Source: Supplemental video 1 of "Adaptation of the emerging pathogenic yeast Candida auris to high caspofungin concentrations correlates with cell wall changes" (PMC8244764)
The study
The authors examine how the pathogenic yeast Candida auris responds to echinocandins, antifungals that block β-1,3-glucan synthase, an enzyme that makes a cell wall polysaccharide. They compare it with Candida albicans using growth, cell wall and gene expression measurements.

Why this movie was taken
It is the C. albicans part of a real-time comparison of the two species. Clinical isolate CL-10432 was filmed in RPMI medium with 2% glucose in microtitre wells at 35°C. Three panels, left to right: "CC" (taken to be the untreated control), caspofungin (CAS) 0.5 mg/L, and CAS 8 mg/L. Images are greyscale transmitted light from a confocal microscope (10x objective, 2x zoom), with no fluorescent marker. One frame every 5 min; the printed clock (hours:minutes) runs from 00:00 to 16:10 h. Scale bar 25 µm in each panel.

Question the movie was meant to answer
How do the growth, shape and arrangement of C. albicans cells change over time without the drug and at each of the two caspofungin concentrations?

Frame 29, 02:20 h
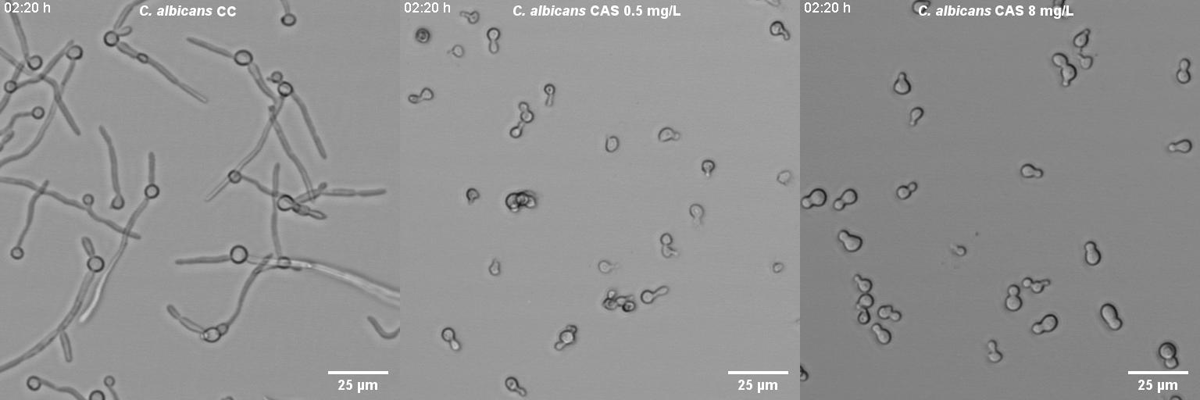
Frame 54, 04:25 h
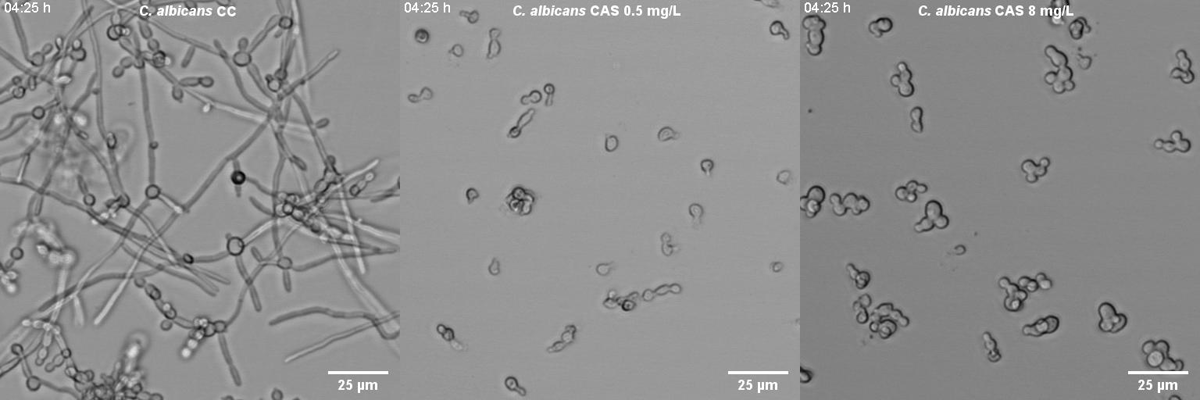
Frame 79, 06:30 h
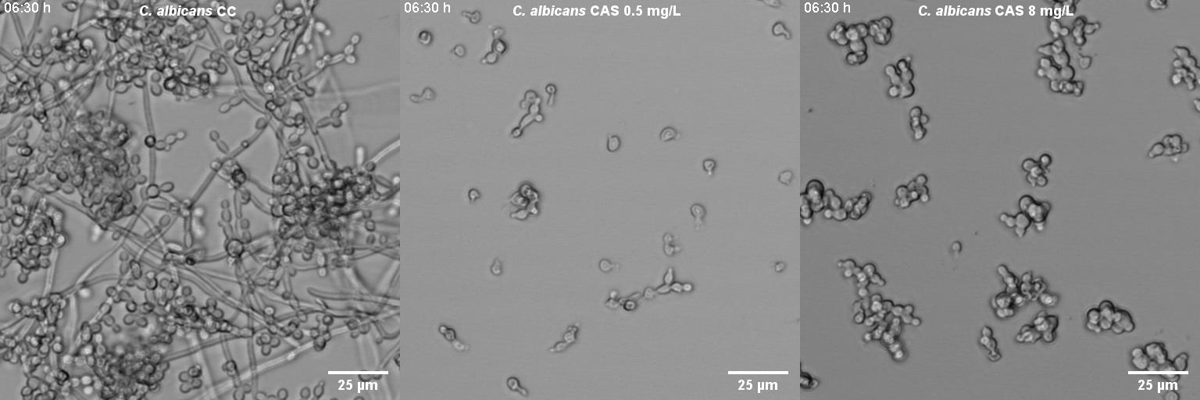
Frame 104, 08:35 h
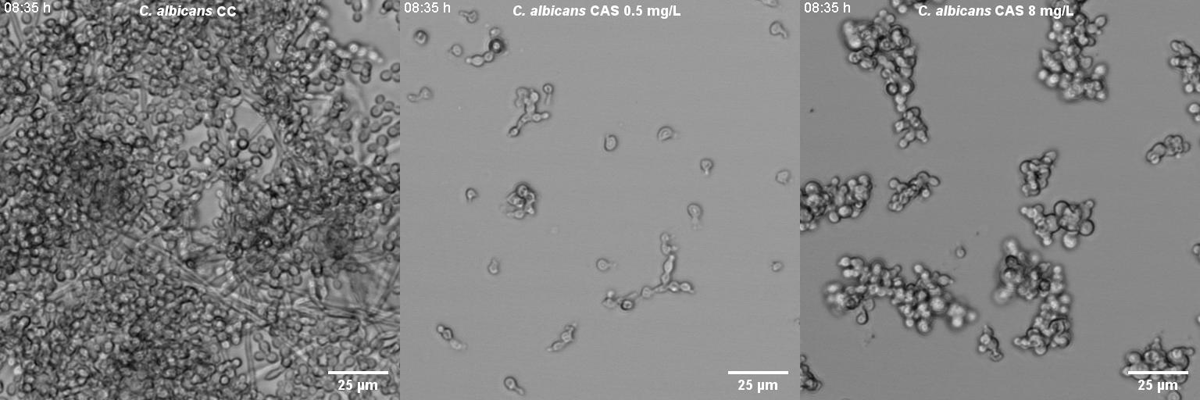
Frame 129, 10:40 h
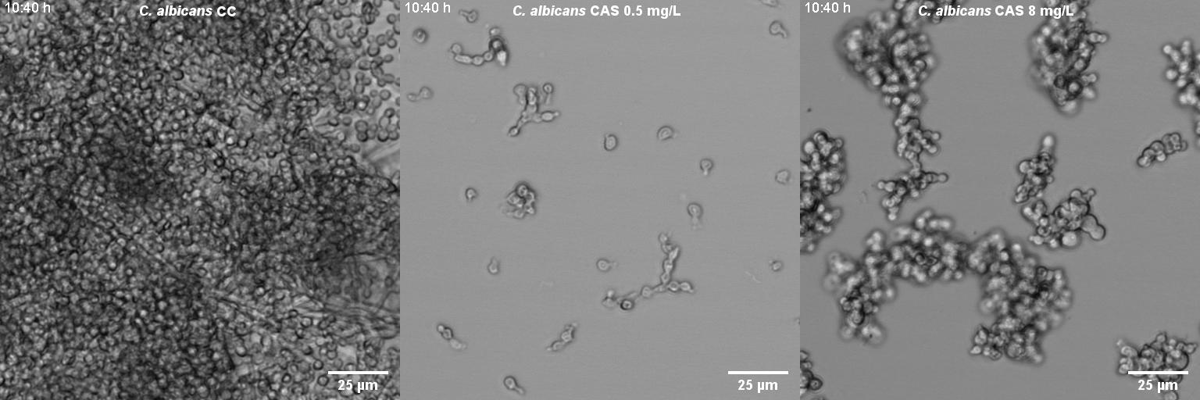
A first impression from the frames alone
The sixteen-fold higher caspofungin dose leaves far more biomass than the lower dose. Seen: from similarly sparse starts, 8 mg/L cells build large attached clumps by 10:40, while the 0.5 mg/L field holds mostly ghosts and a few small branched groups. Established: paradoxical growth at high echinocandin dose is known in some C. albicans isolates. What deserves a second look is how widespread it is: most founders at 8 mg/L regrow within about 1-4 h, so this looks like a population-wide response and not outgrowth of rare mutants. One field per dose is the main weakness.

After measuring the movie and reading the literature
More drug, more yeast: known paradoxical caspofungin growth
In this movie 22 to 24 of 26 yeast cells go on multiplying at a high caspofungin dose, while at most 9 of 27 do so at a sixteen-fold lower dose; this is the known paradoxical effect that the filmed isolate was chosen to show.

Caution first: there is one well and one field per dose, no replicate C. albicans movie, no check of drug activity, and no stain or resistance test. The result below describes these two fields.

Caspofungin weakens the yeast wall, so more drug should mean fewer cells. Here the reverse is seen. Both drug fields start alike: at 00:55 cells cover 7.8% of the 0.5 mg/L field and 8.2% of the 8 mg/L field. By 10:40 they cover 11% and 55%, and the ratio stays between 4.1 and 5.8 at four thresholds.

Founders explain the gap. At 8 mg/L two of 26 certainly lyse and two are uncertain, so 22 to 24 of 26 multiply. At 0.5 mg/L at most 9 of 27 add further cells, about 10 become ghosts and the rest stop. Only two groups there clearly enlarge to the end. The first reader is therefore right, for this field, that growth at the high dose is not the outgrowth of a rare mutant. 'Regrowth' is the wrong word: most cells were delayed, not knocked back. Loss of hyphae, swelling, clumping and slower growth show that the drug was acting.

This is what the movie was made to show. The Methods name the isolate as one with strong paradoxical growth. Figure 1e shows almost no growth at 0.5 and about a third of control growth at 8. Table 3 gives lags of 26 and 8 hours. Figure 6 reprints frames of this movie, and the text describes exploded cells at the lower dose and swollen, aggregated, growing cells at the higher one. The Discussion calls it tolerance, and a review states that mutant selection and drug breakdown had already been excluded. The C. auris movie shows the same tendency weakly.

What is left is the founder count and a hint about timing. At 00:55 about 12 of 26 founders at the low dose but about 4 of 26 at the high dose show a bud or germ tube. A later, blunter bud might give time to reinforce the wall. The evidence is mixed: one cell at 8 mg/L leaks at its new tip, but about 4 of 10 ghosts at 0.5 mg/L show no clear bud, and one faded mother's outgrowth went on growing. The control was already germinating at time zero, so the wells may not share a true start. The cause is untested.

As handed in, the finding is real, but it is the paper's own result and a well-known effect.

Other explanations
1. Rare pre-existing mutants: against, 22-24 of 26 founders grow within hours; a review says resistant-subpopulation selection was excluded. Under 3%. A trait shared by the whole isolate is not excluded.
2. Weak or mis-dosed drug at 8 mg/L: cannot be tested directly. Against: hyphae abolished, swelling and clumping, separate OD and chitin data agree. About 3%.
3. Chance field, focus or start density: starts match and the sign holds at four thresholds, but one field per dose, so the size of the ratio is soft. It is unlikely to reverse the sign.
4. Wells at different ages at clock zero: open. Control cells have germ tubes at 00:00. May explain the budding-time difference; does not readily explain the survival difference.
5. Aneuploidy (PMC12450983): a few colonies after 5 days from about 50 plated cells; too rare and slow for this.

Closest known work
PMC8244764 (source, opened): nearest; same movie, same conclusion. Left over: only a founder count and rough bud timing.
PMC5872308 (review, opened in passages): PG not due to FKS mutation, drug loss or resistant-subpopulation selection; same interpretation. Its 2-3 day escape is A. fumigatus, unlike the hours here.
PMC2271054 (opened in passages): chitin stimulation lets C. albicans survive lethal echinocandin; zones of high-chitin survivors among dying cells; differs in pretreatment and patchy survival.
PMC12450983 (opened in passages): C. albicans PG needs stress pathways; a few reversible aneuploid adaptors; rare and slow.
PMC12884456 (opened in passages): live imaging of C. albicans hyphae in caspofungin, lysis from about 4 h; no high-dose recovery comparison seen in them.
PMC6787722 (opened in passages): PG isolates and treatment response; no single-cell imaging in them.
PMC7560028, PMC9239232 (search openings only, not opened): PG frequency across Candida; A. fumigatus tolerant Eagle effect.
The source's reference 33, cited for earlier C. albicans swelling and loss of hyphae under caspofungin, was searched for and not found among open papers.

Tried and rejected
Automatic nearest-neighbour founder tracking failed for drifting, merging clumps at 8 mg/L, so image-strip tracking with eye reading replaced it. Object counts do not follow cell number because cells stay attached. Area after about 12 h is unreliable. Median object area mixes growth with merging after frame 30. 'Lysis always at a new bud' was tried and rejected. My earlier statement that the second 8 mg/L lysis fell at about 01:40 was wrong: that cell had drifted from its crop and lyses at 02:15-02:25. Six literature searches found no founder-level time-lapse of C. albicans paradoxical growth; the search covers titles and abstracts of open papers only.

